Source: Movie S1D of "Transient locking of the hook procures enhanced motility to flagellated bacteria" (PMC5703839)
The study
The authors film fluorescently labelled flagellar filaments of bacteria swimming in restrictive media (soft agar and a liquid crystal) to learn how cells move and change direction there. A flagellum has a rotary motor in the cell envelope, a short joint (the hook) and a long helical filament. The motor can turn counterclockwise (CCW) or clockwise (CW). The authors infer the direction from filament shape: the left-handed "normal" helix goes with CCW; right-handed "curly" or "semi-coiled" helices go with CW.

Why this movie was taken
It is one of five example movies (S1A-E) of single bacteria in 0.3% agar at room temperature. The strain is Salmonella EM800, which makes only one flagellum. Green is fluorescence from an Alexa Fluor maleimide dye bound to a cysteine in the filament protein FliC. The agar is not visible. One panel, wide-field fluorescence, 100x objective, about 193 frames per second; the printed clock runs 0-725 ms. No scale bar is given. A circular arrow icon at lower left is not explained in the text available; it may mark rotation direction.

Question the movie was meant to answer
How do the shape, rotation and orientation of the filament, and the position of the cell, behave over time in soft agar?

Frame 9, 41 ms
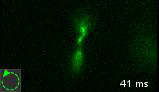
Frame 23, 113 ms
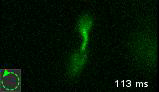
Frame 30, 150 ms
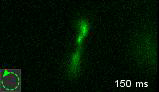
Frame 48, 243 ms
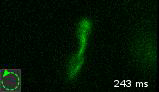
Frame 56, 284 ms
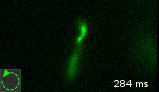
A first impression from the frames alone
A slow cycle of about 28 frames (about 145 ms, near 7 per second) seems to sit under the fast rotation. Seen: poses sampled 28 frames apart look alike in order. Frame 9 resembles 37 (zigzag above lobe), 13 resembles 41 (sharp line entering the lobe), 17 resembles 45 (focus deep in the lobe, other end diffuse), 21 resembles 49 (link bowed beside a tilted lobe), 25 loosely resembles 53, and 29 resembles 57. After the reversal, 109/137, 110/138 and 113/141 also match, and the in-focus part shrinks and grows over a similar time (compact near 101 and again near 129). The notes read the shifts at 41-88, 165-227 and 243-284 ms as separate events or one weak repeat; they may be phases of one cycle. Inference: the off-axis body may counter-rotate or wobble slowly against the filament torque while the mesh holds it, tilting the filament through focus. A beat between fast rotation and the camera could also do this. Only about two cycles are visible before the pause, and the late two-beat alternation makes even-frame matches partly expected.

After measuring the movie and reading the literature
Trapped bacterium rocks slowly beneath its fast-spinning flagellum
In 1 of 4 trapped Salmonella cells that could be tested, the place where the single flagellum joins the body swings about 7.5 times a second under much faster flagellar spinning, most simply because the body is rolling, a motion the authors already describe in another medium.

A bacterium that turns a helical propeller must have its body pushed round the other way. The first reader suspected a slow motion of this sort under the fast spinning in S1D. It is present in that cell, but with a different period, and I could not establish it in any other agar movie.

In S1D before escape, poses recur after 23-26 frames, not 28, and are opposite near 13 and 36. Both the shape component (7.5 Hz) and the sideways position (7.75 Hz, p=0.003) show it over 2.3 cycles. After the reversal there is a weaker version, 1.5-1.8 cycles long, which has no match at lag 28.

What moves is the joint between body and filament. It swings by about 0.5 um, while the far ends barely move. The lobe taken as the body tilts by 6 degrees at 8.0 Hz, opposite in phase to the filament. The pair thus behaves like a crank. The fast motion differs: at 67-75 Hz its phase winds along the filament with roughly the pitch of a normal helix.

The simplest cause is body rolling with the flagellum attached off axis (inferred, 80%). A camera beat should keep the winding phase of the helix and does not fit. Precession of the filament alone fails because the body lobe moves too. Rocking rather than full rolling remains open, and the direction of roll was not measured. A body label and a second frame rate are the missing tests and cannot be run here.

Repeats are negative or undecided. Of three other testable trapped cells, none has a significant cycle: S1B and S1C sway by at most about 0.8 px, and a sway as large as in S1D would have been found there, although one of 2 px would be missed in S1B. S1E is undecided. The 0 of 4 post-escape runs are too short to judge. In S1C the body sits visibly still at an angle. In S8 the method finds a slow and a fast peak.

The biology is largely known. The supplement describes these two oscillations in S8 and assigns them to body and filament. Body counter-rotation with wobble in Salmonella is described in PMC6126814. Fig. S4, which uses S1A-E, gives only pitch and diameter. What is left is a single measurement: one trapped agar cell of four whose body and filament base kept cycling while it could not advance.

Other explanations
1. Camera beat or aliasing (~5%). For: the third harmonic of 67 Hz would alias to ~8 Hz; late rotation is near half the frame rate. Against: flat phase instead of helical winding, amplitude about 7 times the fast motion, equal phase in odd and even frames (central rows 23-32 deg), and no sway of this size in S1B and S1C, filmed at the same rate with fast lines at 74-92 Hz. The decisive test, a second frame rate, cannot be run.
2. Filament precessing on its hook with the body still (~5%). Reported for fixed cells (PMC4686982). Against: the body lobe itself tilts at 8.0 Hz, and the base swings most and the far end least.
3. Rocking of a bent body-filament unit by an elastic mesh, without full roll (~8%). Not excluded: two-dimensional views cannot easily separate rocking from circling; the sharpness changes favour circling weakly.
4. Drift or focus wander (~2%). p=0.003-0.005 early; for the late run alone it cannot be excluded firmly (p up to 0.04).

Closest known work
Nearest: PMC5703839 (source, opened): same two-frequency filament motion with the same assignment, in liquid crystal (S8, Fig. S3). Left as new: a value for one trapped cell in agar.
PMC6126814 (opened, passages): Salmonella; CCW flagella make the body counter-rotate and wobble off axis, body angular velocity measured. Differs: many flagella, free liquid.
PMC4686982 (opened, brief passages): precession of a flagellum on a cell fixed to glass. Differs: body fixed.
PMC13188907 (opened, passages): Pseudomonas in soft agar, filament swings between pores while the body stays confined. Differs: no regular body cycle in the passages read.
PMC10866024 (not opened, abstract): states body counter-rotation as general knowledge.

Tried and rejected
- 28-frame period: peak is at 23-26 frames early and 21-24 late.
- Two-frame beat: odd and even frames agree in phase.
- My first reading that S1E repeats the cycle at ~12 Hz: not significant in the sideways-position test (p=0.53, best 6.5 Hz), withdrawn.
- My first reading that post-escape runs repeat it: 0 of 4 significant, withdrawn.
- Body lobe analysis in a check used flipped rows and mislabelled the ends; redone with correct rows in a check.
- First straightening turned the image the wrong way; redone in a check.
- No-rotation frames 60-69 as a control: under one cycle, uninformative.
- S1E black frames 50 and 66 were replaced before analysis.

